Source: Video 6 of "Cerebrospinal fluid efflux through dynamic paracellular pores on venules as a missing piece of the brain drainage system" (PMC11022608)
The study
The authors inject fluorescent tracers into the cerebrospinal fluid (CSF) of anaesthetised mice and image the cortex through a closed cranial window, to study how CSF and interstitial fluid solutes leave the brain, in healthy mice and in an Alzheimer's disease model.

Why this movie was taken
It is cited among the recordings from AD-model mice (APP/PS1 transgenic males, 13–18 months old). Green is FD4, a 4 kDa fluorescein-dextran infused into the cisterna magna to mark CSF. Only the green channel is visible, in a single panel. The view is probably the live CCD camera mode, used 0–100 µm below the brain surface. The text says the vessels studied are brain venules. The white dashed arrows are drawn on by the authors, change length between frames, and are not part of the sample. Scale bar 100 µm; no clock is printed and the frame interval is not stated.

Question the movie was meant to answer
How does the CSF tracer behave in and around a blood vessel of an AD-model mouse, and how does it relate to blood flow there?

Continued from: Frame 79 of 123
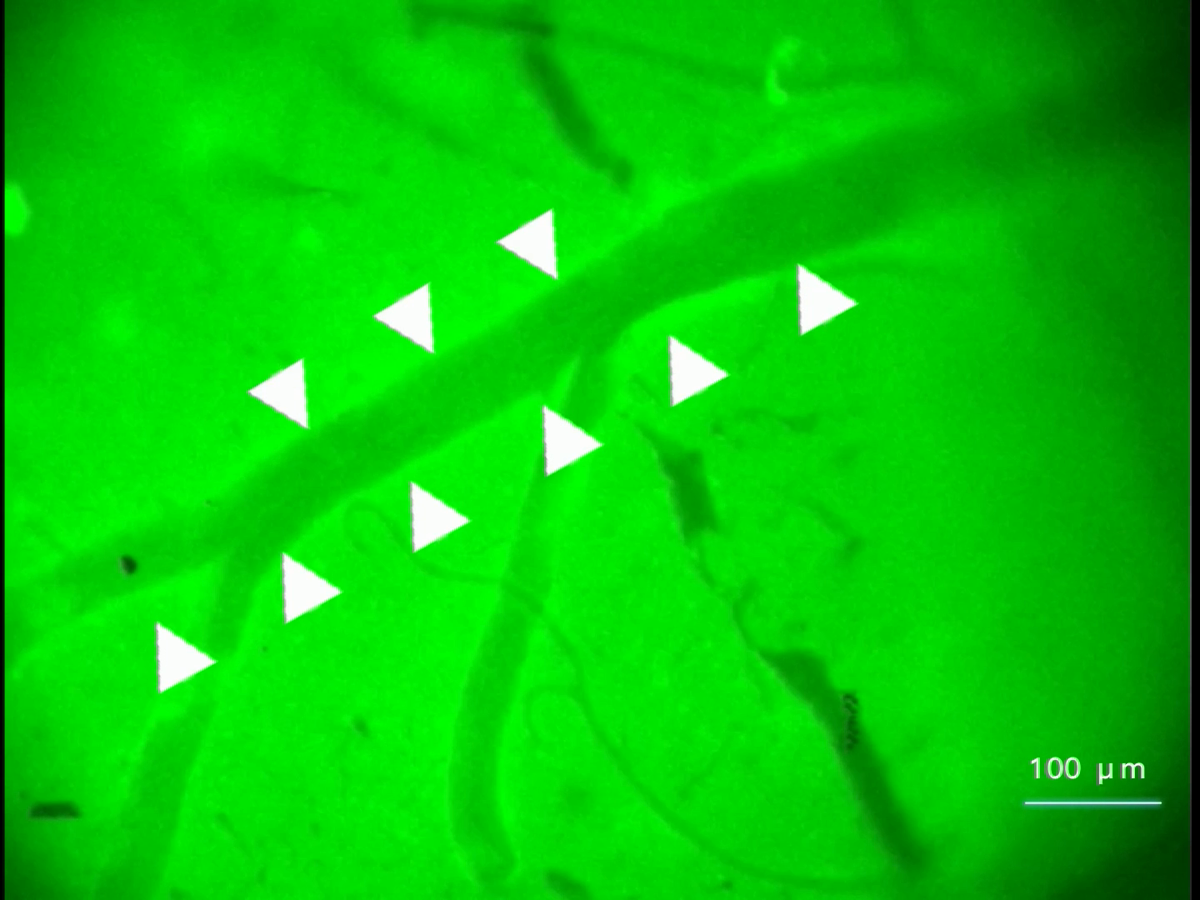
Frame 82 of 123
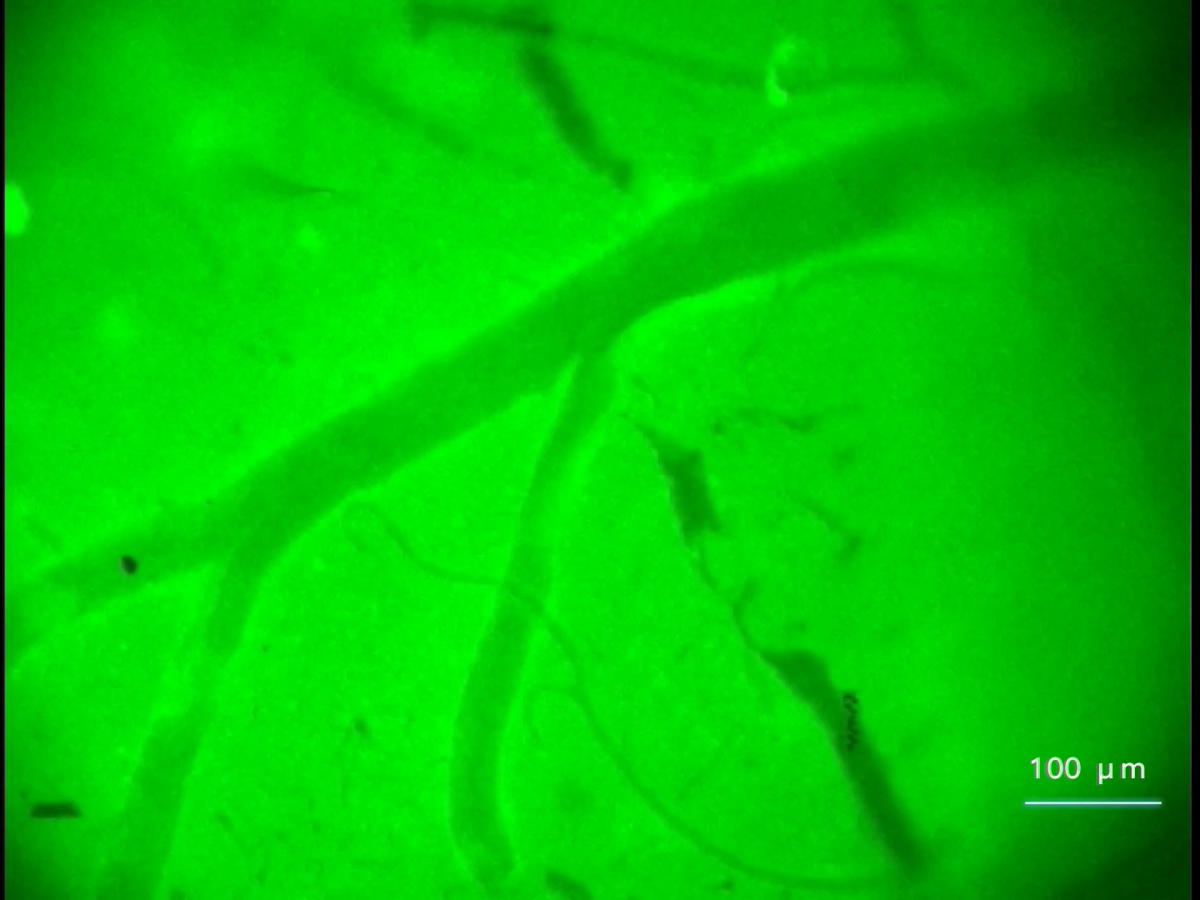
The venule and its CSF surroundings did not visibly change. FD4 stays brighter outside the vessels than in their blood, and with the arrows gone no tracer front crosses the wall and no moving stream follows the trunk.

The middle branch's dark column ends bluntly, still broad, far from the trunk and close to the edge of the view. It may turn down into the cortex there, as an ascending venule does where it brings blood from deeper capillaries to the surface. In another recording of this field, however, the column runs on past this point, so the blunt end could also be a focus limit or a break in the blood rather than the vessel's bend. In other mouse studies, the space around ascending venules is one proposed, and disputed, exit for interstitial solutes. If FD4 were leaving along it in bulk, a bright cuff might gather around this end; a thin paler rim, a few per cent above the tissue, lines the column and holds steady. Slow or deeper efflux would escape this view, so that route stays untested.

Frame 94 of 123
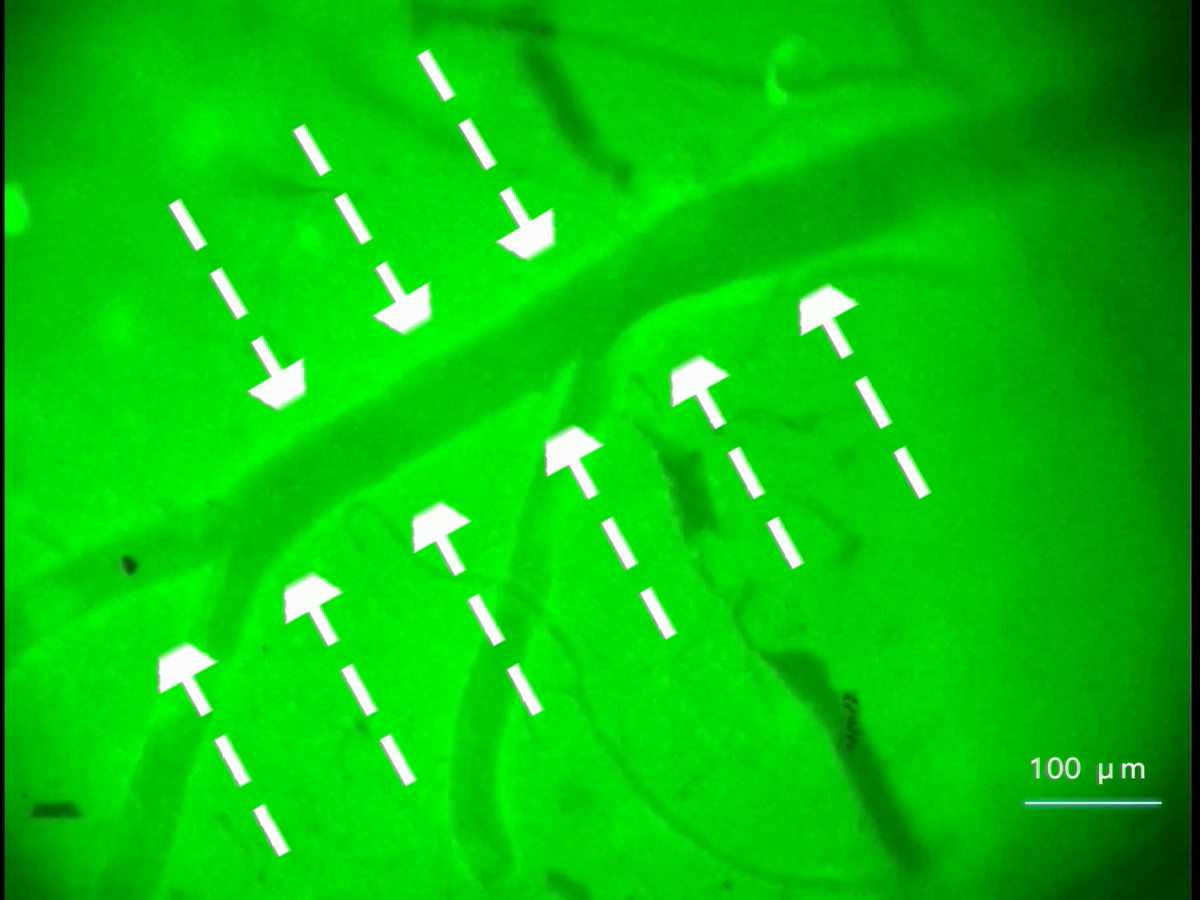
The venule and its CSF surroundings did not visibly change. FD4 stays brighter outside the vessels than in their blood, the trunk and branches hold their calibre, and no tracer front moves with the arrows as they regrow toward the trunk. The slight dimming affects vessel and tissue together, so it does not show clearance.

The tissue beside the wall offers another test. If the venule drew in FD4 fast enough to outpace resupply by diffusion, tracer should thin out next to it and leave a dim halo. The opposite is seen: signal is a few per cent higher along both walls than farther away, and most so in the wedge beside the junction. That argues against the wall being a strong diffusive sink, although bulk flow along a perivascular space could deliver tracer without a halo, and out-of-focus CSF above the cortex could hide a shallow one. Slow uptake, or FD4 kept outside a largely excluding endothelium, fits better.

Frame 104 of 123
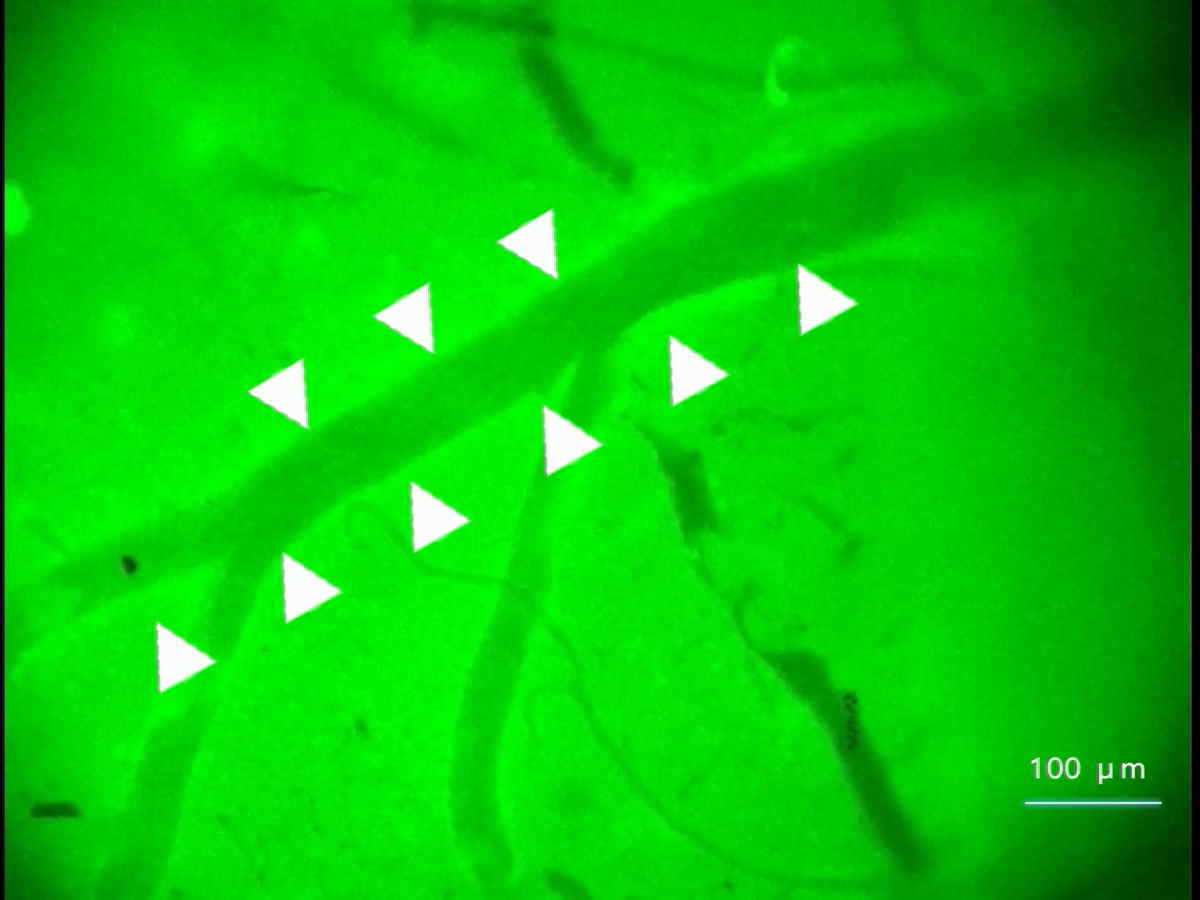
The venule and its CSF surroundings did not visibly change. FD4 stays brighter outside the vessels than in their blood, the trunk and branches keep their calibre, and the wedge of tracer at the junction holds its width while the arrows reach the wall and shrink to heads. The fine thread and small dark specks look crisper at the end, but this happens across the tissue at once, so it is a focus or video-coding change.

The disease remains the least tested part of the picture. In other work on APP-transgenic mice, vascular amyloid gathers mainly in the walls of pial and penetrating arterioles, where it may hinder perivascular transport, and much less in venules. FD4 does not label amyloid, so deposits here could go unseen. The steady tracer around this venule could reflect impaired clearance, but a healthy one might look the same over so short a recording.

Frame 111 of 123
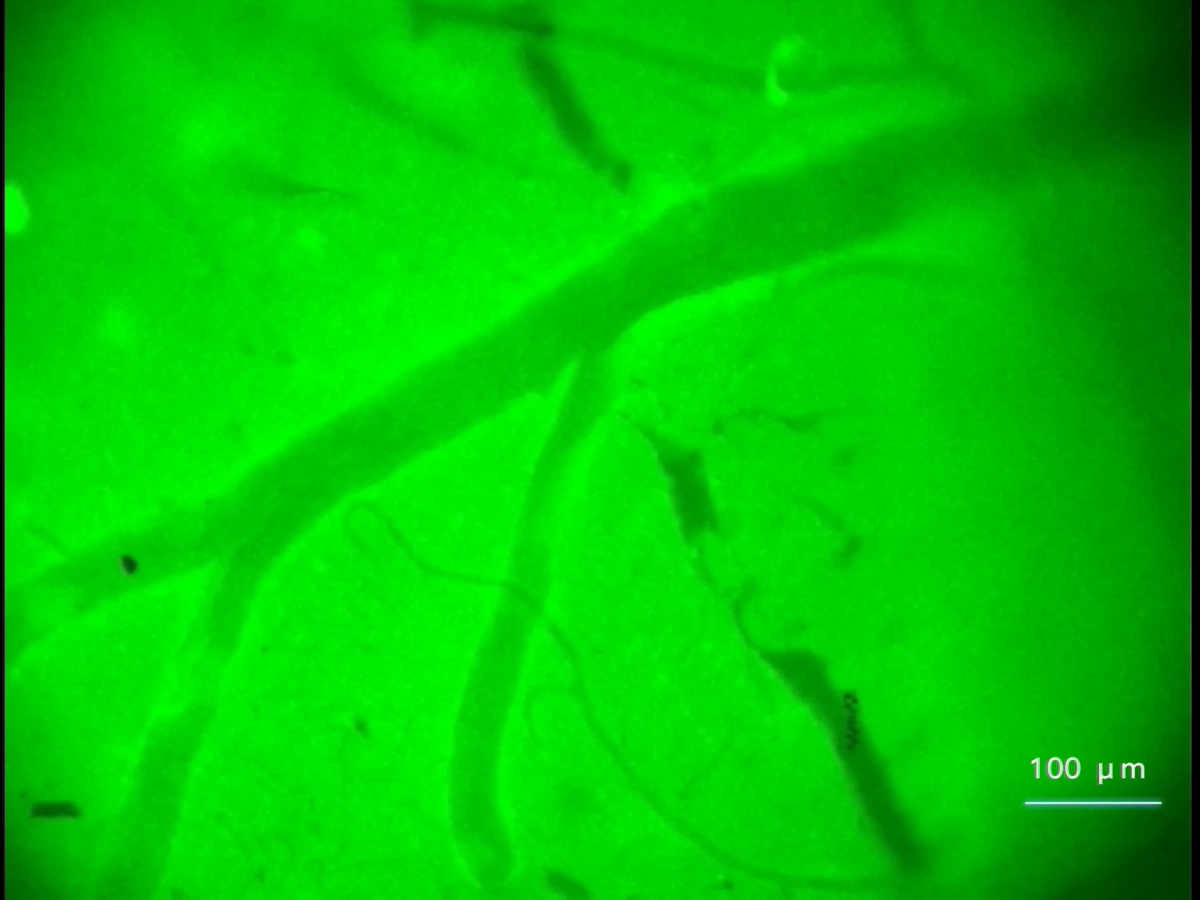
The venule and its CSF surroundings did not visibly change. FD4 stays brighter outside the vessels than in their blood. The wedge of tracer at the junction keeps its width after the arrowheads vanish, and no front crosses the exposed wall.

The trunk's narrower end, probably upstream, is paler inside than the stretch beyond the first junction. This looks like one lumen with darker edges rather than two vessels meeting: in another recording of the field, the same stretch is a single pale tube with both walls outlined, while the first branch sends a dark column into the trunk beside it. Blood here probably carries fewer red cells than the blood joining from that branch, and tracer-bearing plasma or fluid in the lumen could add to the paleness. Light from FD4 above the vessel would also contribute. The pale stretch holds its place and brightness and cannot be followed past the first junction, so it does not show tracer entering the blood or moving with it.

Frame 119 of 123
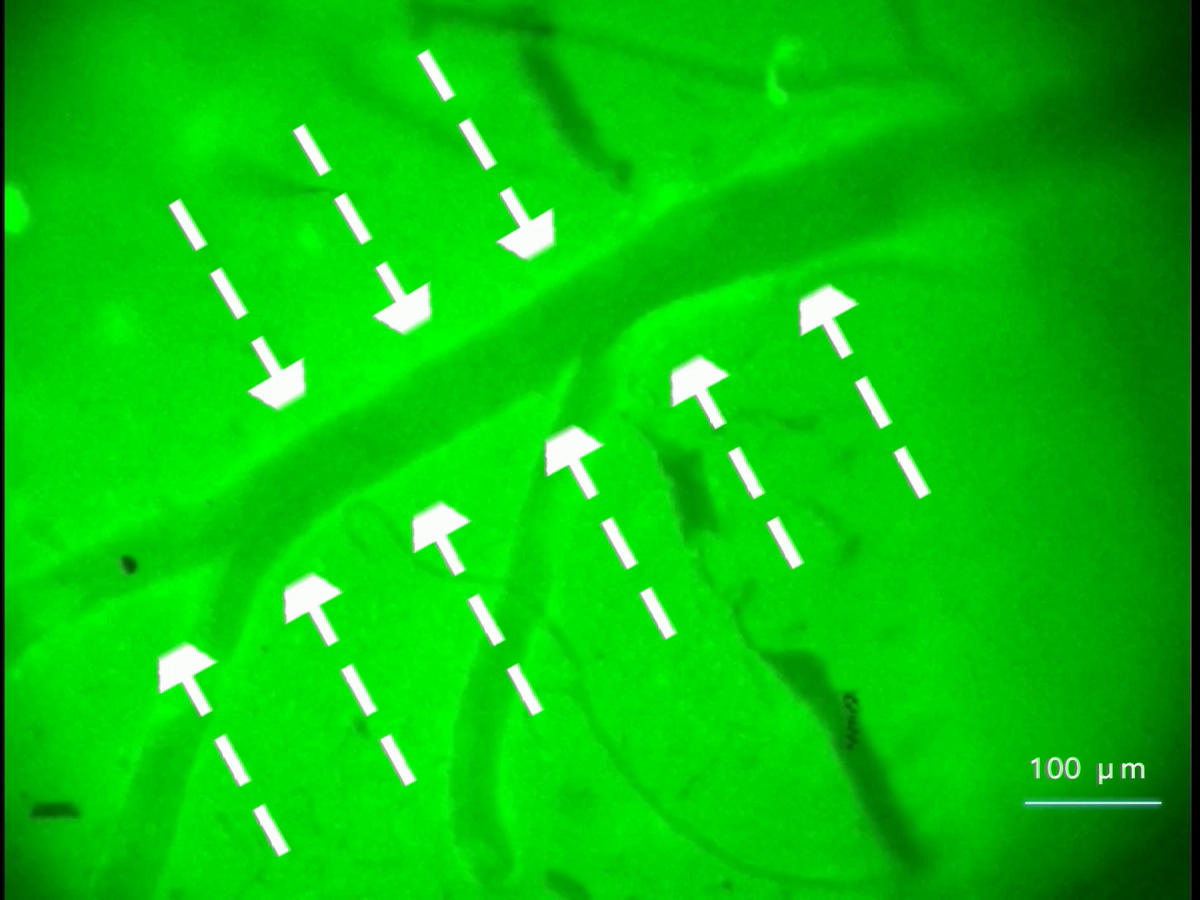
The venule and its CSF surroundings did not visibly change. FD4 stays brighter outside the vessels than in their blood, the trunk and branches keep their calibre, and the wedge of tracer at the junction holds its width. Only the arrows regrow toward the trunk; the faint dimming at the end is shared by vessel and tissue, so it does not show clearance.

Blood flow itself remains unseen. The trunk's blood is even along its length, and nothing in it shifts from image to image. In another recording of the same vessel, the blood is patchy and darker, and its patches visibly creep downstream. The smooth column here fits blood too fast and well mixed to resolve, but also evenly packed blood that is hardly moving. The compact dark speck over the narrower end keeps its place and probably lies above the vessel, so it does not decide between them. Plasma may be removing small amounts of entering FD4, or the endothelium may largely exclude it. A separate plasma marker, or FD4 measured in venous blood, could distinguish them.

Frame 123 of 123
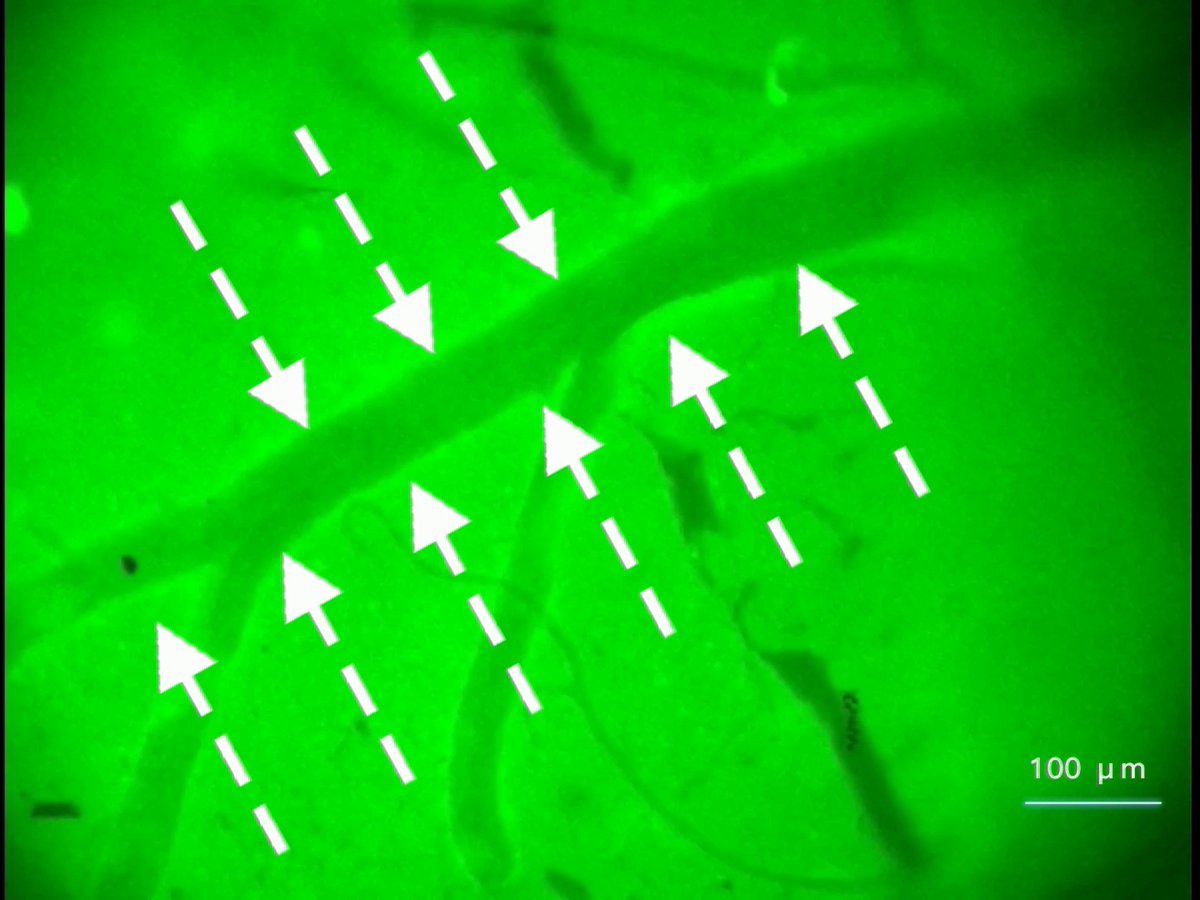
The venule and its CSF surroundings end the recording without visible change. FD4 stays brighter outside the vessels than in their blood, the trunk and branches keep their calibre, and the wedge at the junction neither widens nor drains as the authors' arrowheads complete at the wall.

Steady brightness shows only that supply and loss roughly balance, so individual FD4 molecules may be exchanging through the perivascular space all the while.

Any loss may also occur outside this view. In other mouse studies, CSF solutes can pass into the dura where bridging veins cross the arachnoid, downstream of surface venules like this one, and leave through meningeal lymphatics. The authors' proposed inflow toward the venule remains possible, but the movie shows neither tracer crossing its endothelium nor blood carrying it away, and without a healthy comparison it cannot reveal an effect of disease.

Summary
A cortical surface vessel, a venule according to the paper, appears to collect blood from side branches and widens from about 40 µm to 65–70 µm as they join. Its endothelium separates that blood from the perivascular and pial spaces, where CSF and interstitial solutes can exchange. FD4 had already spread through these surroundings by frame 1, so its arrival was not recorded. From frame 1 to frame 123 the system looked steady: the tissue stayed brighter than the blood, calibre held within about 1–2 µm, and the tracer-rich margin along the walls, strongest beside the main junction, neither filled nor drained. The small brightness changes affected vessel and tissue together. The authors' arrows repeatedly grew toward the trunk and shrank away, but no tracer moved with them. Steady contrast could mean that the endothelium largely excludes FD4, or that slow entry is diluted and carried off by blood. FD4 may also exchange continuously outside the wall with supply and loss in balance. The movie holds only 35 distinct camera images at an unstated interval, so no rate can be given.

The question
The movie answers only partly. It shows where FD4 is: in the CSF and tissue around the vessel, with a brighter margin along both walls, while the blood-filled trunk stays darker. Frames 1, 29, 55, 82 and 123 show this, most clearly 82, which has no arrows. It does not show how FD4 relates to blood flow. The authors propose movement toward the venule, but no front crosses the wall and nothing is seen moving in the blood. A paler layer along the wall opposite the main branch fades within about 100 µm and never moves; converging blood streams or overlying tracer could explain it. The absence of a dim halo at the wall argues against strong diffusive uptake; slow uptake remains possible. Red-cell absorption and out-of-focus light prevent reading lumen brightness as tracer concentration. Without a healthy comparison, no disease effect can be judged.

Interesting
1. Another recording of this same field (Supplemental Video 5) shows the trunk in a different state. Its blood is darker and patchy, creeps toward the wider end by about 1–3 µm per camera image, and is broken beside the main junction by a stretch as bright as the tissue; the wall margin is much weaker there. FD4-bearing fluid may have replaced blood in that stretch, or the vessel may have been flattened. I am confident that the two states differ and unsure of their order or cause; the focus also differs slightly. One continuous, clocked recording with a plasma dye and a wall marker would show how one state becomes the other.

2. The branch farther from the main junction loses its dark blood column for roughly 50 µm, then regains it (all frames, clearest in 82). The gap is in the same place in Video 5, where the branch keeps its outline across it, so a cell-poor, tracer-bright stretch of lumen is more likely than a narrowing. I am confident of the gap and moderately so of this reading. Plasma labelling with red-cell line scans would test it, and an amyloid dye would look for deposits.

3. A fine thread 6–8 µm wide makes a tight hairpin near the trunk and crosses the middle branch. It could be a tortuous capillary, as seen in aged or amyloid-bearing brains, or a fibre above the cortex; it blurs together with superficial specks in Video 5, which favours a superficial position. Confidence in a capillary is low. An intravenous dye would show whether it is perfused, and age-matched wild-type mice whether such loops relate to disease.

